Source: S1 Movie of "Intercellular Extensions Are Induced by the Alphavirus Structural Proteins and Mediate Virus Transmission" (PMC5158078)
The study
The authors use Sindbis virus and other alphaviruses in cultured cells, with fluorescently tagged virus, fixed-cell staining and electron microscopy, to ask how infection affects the host cell's cytoskeleton and surface, and how infected cells interact with their neighbours.

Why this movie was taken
It is the live-cell part of the basic description of infected cells. Vero cells stably expressing GFP-actin (green) were infected with Sindbis virus whose E2 envelope protein carries mCherry (red; mCherry-positive cells are infected). Filming began about 7 h after infection, at 37°C, in one two-colour widefield view on a TIRF microscope (60X objective). The printed clock runs from 00:00:00 to 00:59:00 over 60 frames, so about 1 min per frame; the caption says every 10 s, the methods every 60 s. The scale bar is 10 µm by the movie caption, but 20 µm in the legend of the related figure, so the scale is uncertain.

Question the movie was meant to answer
How do the surface, position and cell contacts of an infected cell behave over an hour, next to those of its neighbours?

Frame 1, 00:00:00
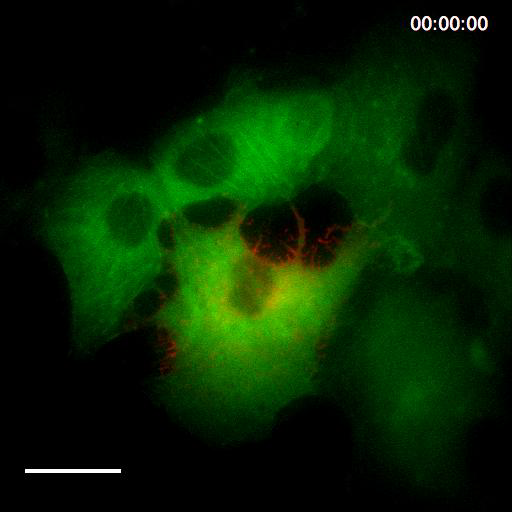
Vero cells, an epithelial kidney line, spread on a substrate using actin: bundles brace the cell body, while filaments at the margin build ruffles and protrusions. GFP-actin reports this cytoskeleton. Sindbis virus makes its E2 envelope protein in the ER and sends it through the Golgi to the plasma membrane, where new particles bud; mCherry-E2 therefore marks both the secretory route and the virus-modified surface. The experiment asks whether a cell making virus handles its edges and contacts differently from its neighbours.

At about 7 h, one central cell is clearly infected, and E2 has already reached its surface. E2 is concentrated beside the nucleus, probably in the Golgi region, and along fine, sometimes branched projections fringing the cell's free edges. Most are short and show little GFP-actin, though thin structures could hold too little to detect. A thicker E2-positive process spans the cell-free gap toward the neighbour above, and the cell's tapered arm meets the neighbour to the side, where fine E2 strands continue past its tip. The surrounding cells lack obvious E2 and such fringes; two show straight actin fibres, and one has a ring-like actin ruffle near that arm. One frame cannot separate growing extensions from retraction fibres left by a withdrawing edge.

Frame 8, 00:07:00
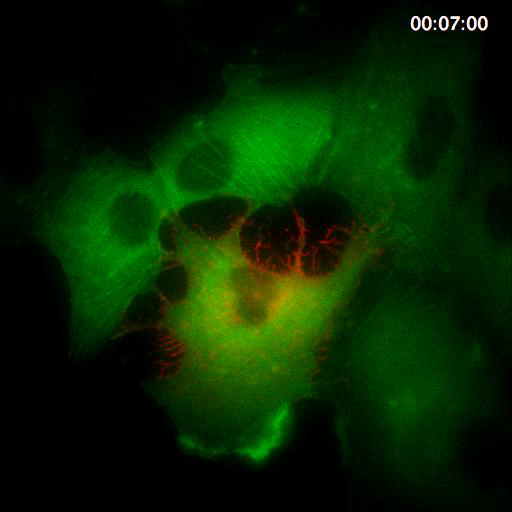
The infected cell polarises: it builds a new leading edge at its lower margin while its opposite edge draws back. GFP-actin is diffuse there for the first minutes, then gathers into a thin rim by 4 min that thickens and extends round the adjoining concave edge as the margin advances slightly. This is probably a lamellipodium beginning to ruffle, driven by Arp2/3-branched actin, so infection has not stopped the cell from assembling actin. E2 is not evident in this rim.

At the other end, the cell-free gaps above and to the side widen and the nucleus shifts slightly toward the new front. The E2 strands keep spanning these gaps, and several look longer as the cell body recedes. That favours retraction fibres for part of the fringe, though sharper focus or added E2 could also make strands more visible. The thick process stays in place throughout. The ring-like ruffle by the infected cell's arm loosens and disperses, as transient ruffles do.

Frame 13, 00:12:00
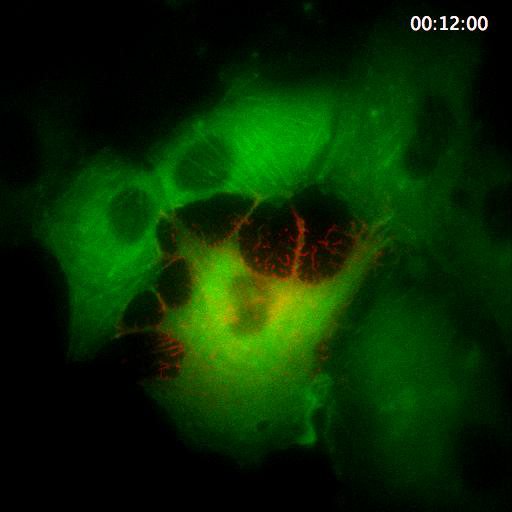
The infected cell shifts its protrusion from the lower margin toward the neighbour beside it, and that neighbour comes to meet it. The actin rim folds into loops at 8 min, breaks up by 9 min, and by 11 min persists mainly on the side facing that neighbour. There the lamella fills much of the concave notch, while the neighbour's facing edge, under a thinner actin rim of its own, advances from the other side. Together they nearly close the upper part of the gap by 12 min; whether a junction forms cannot be told. The lower margin keeps its ground as its actin fades, so the rim has probably disassembled locally rather than the edge collapsing. A small dark spot behind the front from 10 min might be a macropinosome, or simply a thin area or hole.

On the opposite sides, retraction slowly opens the gaps, but several E2-positive strands remain anchored to neighbours and become straighter or longer. Some now show GFP-actin along with E2, as does the thick process, suggesting actin-containing bridges. The short E2 projections bend and rearrange without clear net growth.

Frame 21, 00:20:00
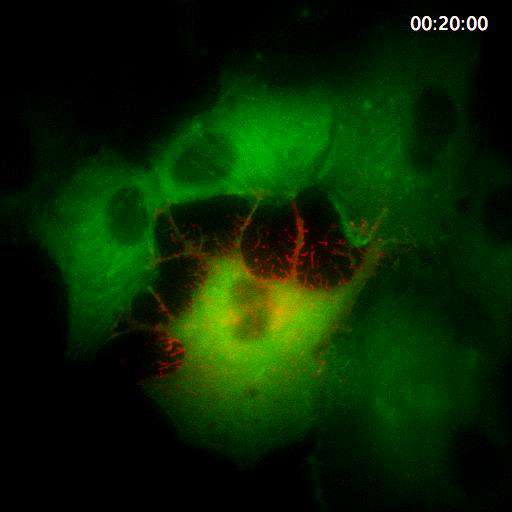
The infected cell completes its advance against the side neighbour while its trailing side pulls out into fibres. By 15 min its lamella fills the notch, and the ruffle rounds into an actin ring at the contact, broadens at 16 min, then fades by 20 min. This resembles a circular ruffle that assembles and disassembles, though cell overlap leaves its ownership uncertain. The dark spot behind the front moves toward the nucleus, which makes a macropinosome more likely.

On the opposite side, the upper lobe facing the left neighbour recedes steadily, losing about a quarter of its remaining area between 14 and 20 min and leaving branched E2-positive strands where there had been cell sheet. This is direct evidence that some strands are retraction fibres. The thick process persists, and the upper neighbour raises a small bulge beside the other long bridge by 16 min.

Near the arm's tip, branched GFP-actin appears at 15–16 min. By 19 min the adjacent neighbour, without obvious E2, has built an actin-rich edge that pushes into the gap among the E2 strands, probably a lamellipodium. The arm narrows, but its tip stays in place.

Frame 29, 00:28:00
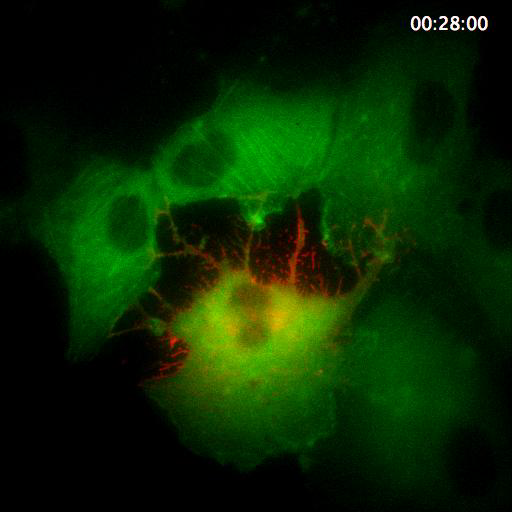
The uninfected-looking neighbours now take the lead in closing the gap that the infected cell is vacating. The upper neighbour spreads its small bulge into a thin lamella between the two long bridges by about 24 min. By 27–28 min it has gathered a dense GFP-actin focus where the left bridge meets it, with the E2 strand still running through. The bridge may be guiding or triggering local actin assembly, or the lamella may simply have folded into a ruffle on reaching it. The actin-rich edge of the neighbour at the arm's tip also advances further among the strands. Neither cell shows obvious E2 of its own, so these protrusions look like responses to free space or contact, not infection.

The infected cell's arm thins near its base, leaving a branched tip anchored on the neighbour, and its upper lobe recedes slightly more. One short E2 strand in the gap has held its place since about 8 min while the cell edge drew away from it, so it is probably stuck to the substrate. Both long bridges persist. The lower margin becomes scalloped with a faint actin rim from about 25 min, so ruffling has resumed there.

E2 keeps accumulating in this cell: its total fluorescence is about a third above that at 1 min, with no sustained rise in the neighbours. E2-bearing cytoplasm now divides the nuclear shadow, at first single, into two dark areas, probably because the nucleus has folded or the Golgi lies across it.

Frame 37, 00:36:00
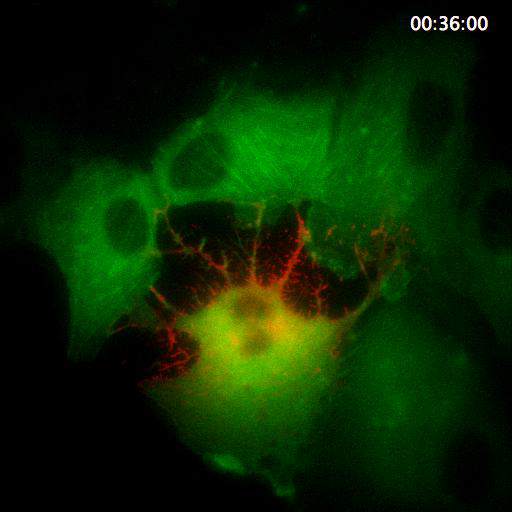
The infected cell resumes its move away from the gap, and two neighbours probe the space behind it. At its lower margin a dense GFP-actin ruffle appears by 29 min, spreads along the edge until 33 min, then splits, leaving a narrow protrusion by 35 min. The flank facing the side neighbour draws in meanwhile, with fine strands appearing there, so the broad front narrows rather than simply advancing. The rear edge also recedes, especially beside the arm, exposing more branched E2 strands.

Toward the left neighbour, a small actin patch at the infected cell's edge opens into a ring by 29–30 min, is broadest at 31–33 min, then fades to a faint sheet among the strands. It expands outward from the infected cell's edge, so it is probably that cell's ruffle, though overlap leaves doubt. A second ring forms beside the arm's tip from about 31 min and overlies the side neighbour by 36 min.

The upper neighbour's actin focus disperses while its bridge persists, favouring a transient ruffle over stable assembly at the contact. The neighbour near the arm advances fastest after 33 min, reaching the right bridge, which tilts and seems to bend there. E2 puncta now overlie its lamella where strands had been, perhaps broken or overrun; uptake cannot be judged.

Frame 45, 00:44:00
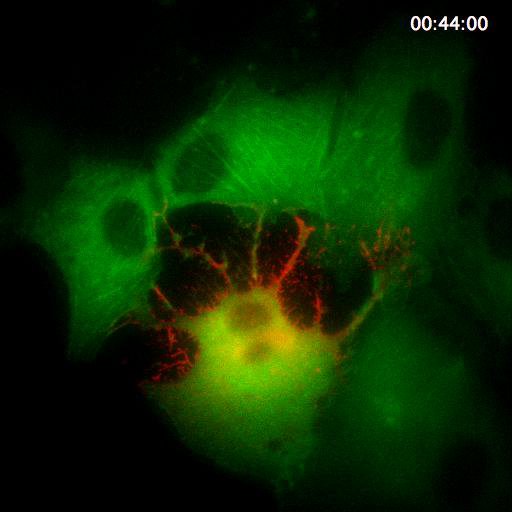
The infected cell's front goes quiet while its rear keeps slowly withdrawing. The dense ruffle at the lower margin is gone by 37 min and the narrow protrusion by 39 min, yet the edge largely holds its ground, so the branched actin has probably disassembled without collapse. A dark spot left just behind the front might be another macropinosome, or a thin area. The perinuclear region shifts slightly toward this front, and the rear edge recedes most beside the arm, whose base thins and leaves a longer E2-positive strand.

The neighbours' probing also subsides. The lamella that had reached the right bridge loses its actin-rich border and partly draws back, so it has not sealed the gap. E2 puncta stay over that neighbour, as expected if they are attached. The right bridge persists but kinks near its far end, probably still tethered there. GFP-actin gathers on the arm near its tip from about 41 min, either the arm's own or the neighbour's.

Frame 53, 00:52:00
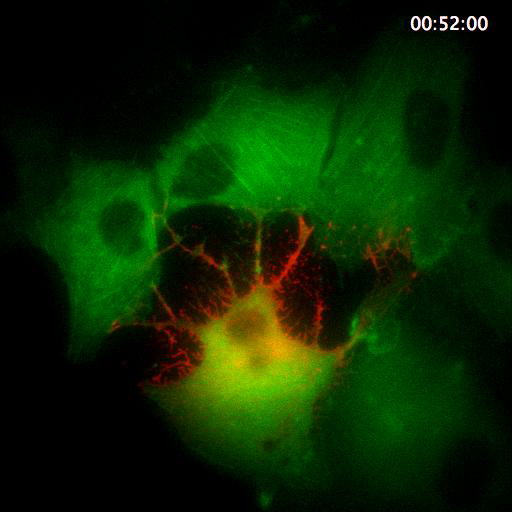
The infected cell's actin activity resumes while its rear is still drawn out. At the quiet lower margin a looped GFP-actin ruffle appears by 47 min, is dense at 48, and narrows to a small protrusion by 52, so the earlier lull was a pause between bursts.

Along the arm, the actin near the tip opens into a ring by 47 min that shifts toward the arm's base and comes to overlie the side neighbour. This resembles a travelling circular ruffle, though the overlap hides its owner. Behind it, the outer arm fans into a thin, E2-speckled sheet, probably the arm's own membrane respreading.

The rear edge hollows on both sides of the nucleus, leaving it in a narrow peak with longer, radial E2 projections, while the bridges straighten and persist, as expected under tension. The lamella beneath the right bridge withdraws further. Many E2 puncta keep their places, but most still overlie what remains of that neighbour, so they could be held by the cell or by the substrate. Only the branched tip now hangs partly over cell-free space.

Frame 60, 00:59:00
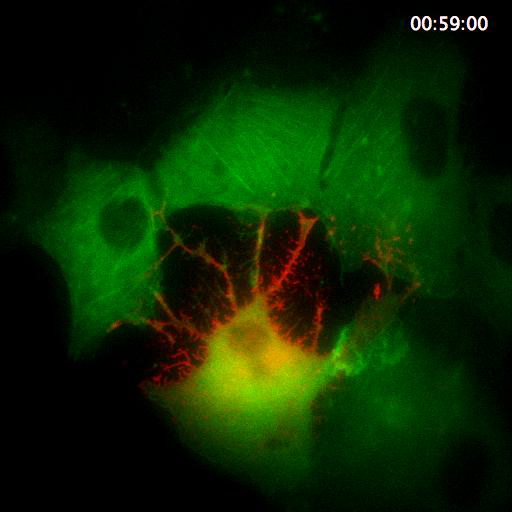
The upper neighbour, with no obvious E2, abruptly lets GFP-actin into its nucleus: the nuclear area excludes the reporter at 52 min but is nearly filled by 53, and stays filled to the end. Nearby nuclei stay dark, so a focus change is unlikely. The speed suggests nuclear envelope breakdown at mitotic entry, or envelope rupture; the cell has not rounded, and its straight actin fibres remain.

Beside the infected cell, the actin ruffle condenses at the arm's base by 54–56 min, then spreads into an irregular mesh reaching the cell body. The outer arm broadens into a thin sheet, while its link to the body becomes hard to trace, either thinned or hidden beneath actin whose owner remains unclear. Near the arm's tip, actin briefly gathers among the branches, and a hanging E2 strand shortens into a compact bead by 58 min, probably by recoiling. As the nearby lamella retreats, a bright E2 punctum at its edge moves back with it, so that one is probably attached to the neighbour.

The lower protrusion disappears, yet the long bridges persist. The right one keeps its width and its side spikes, and has lengthened by roughly half since filming began, so it has been drawn out while tethered. Total E2 is now about 1.7 times its 1-min level. Over the hour, these attachments have outlasted successive ruffles.

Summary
Vero cells move and hold their neighbours through actin: branched filaments push out lamellae and ruffles, while adhesions resist the retracting rear. Sindbis E2, made in the secretory pathway, marks the infected cell's surface, including strands with little visible GFP-actin.

At 0 min the infected cell already carried E2-rich projections and a thick process reaching a neighbour. It built a ruffling front by 4–7 min and met the advancing side neighbour by 15 min. Bursts of ruffling returned at 29–36 and 47–52 min, separated by lulls. Its opposite side withdrew throughout, and its nucleus moved about half a scale-bar length. Its total E2 signal rose about 1.7-fold from 1 to 59 min with no sustained rise in the neighbours, so E2 was still accumulating. Where the cell sheet receded, branched E2 strands remained; the long bridges straightened, and the thick process lengthened from about 0.6 to 1 scale bar, probably under tension. Neighbours without obvious E2 probed the gap from 16–19 to about 39 min, but their lamellae had largely withdrawn by 52 min. At 53–59 min an actin mesh spread at the arm's base while the bridges persisted.

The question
The movie answers this partly. The infected cell's surface carries many E2-positive projections from the start, its body shifts away from several neighbours, and its contacts narrow into branched strands and long bridges that outlast the ruffles (0, 12, 28, 44 and 59 min). Its neighbours mostly stay in place and make transient lamellae without a comparable visible fringe.

Some strands clearly arise by retraction (14–20 min); the origin of the first process precedes filming. In related alphaviruses, long extensions containing actin and tubulin stably attach to neighbours and pass virus without joining the two cytoplasms, and expressing the viral structural proteins is enough to form them in Vero cells (PMC11796390). The bridges here resemble these in attachment and persistence, but tubulin is not labelled and retraction lengthens them. E2 labels only the infected cell, so fine neighbour projections could be missed. With one infected cell and no uninfected control, the movie cannot show that infection causes this behaviour, or that virus crosses the bridges.

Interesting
1. GFP-actin abruptly fills the upper neighbour's nuclear area between 52 and 53 min and stays there to 59 min. The nuclear barrier probably opened, through mitotic entry or rupture. I am confident of the change, not its cause. Longer filming with a DNA dye, a lamin marker and an NLS reporter would distinguish these.

2. The upper neighbour concentrates actin where its lamella meets an E2-positive bridge at 27–28 min, then loses it by 36 min. Contact might trigger local assembly, or the lamella may simply have folded. Confidence is low, from one event. Counting foci at bridges from infected cells, from mock-infected cells with a membrane label, and at bridge-free edges would test this.

3. E2-positive material left behind seems to be held in two ways. One short strand keeps its place in the cell-free gap from about 8 to 32 min while the infected cell's edge recedes, so it is probably stuck to the substrate; a punctum at a neighbour's edge moves back with that edge at 53–59 min, so it is probably stuck to the cell. They could be retraction fibres, shed membrane or virions. Confidence is moderate for anchoring, from one example each, and low for content. Interference reflection imaging and correlative electron microscopy would test both.

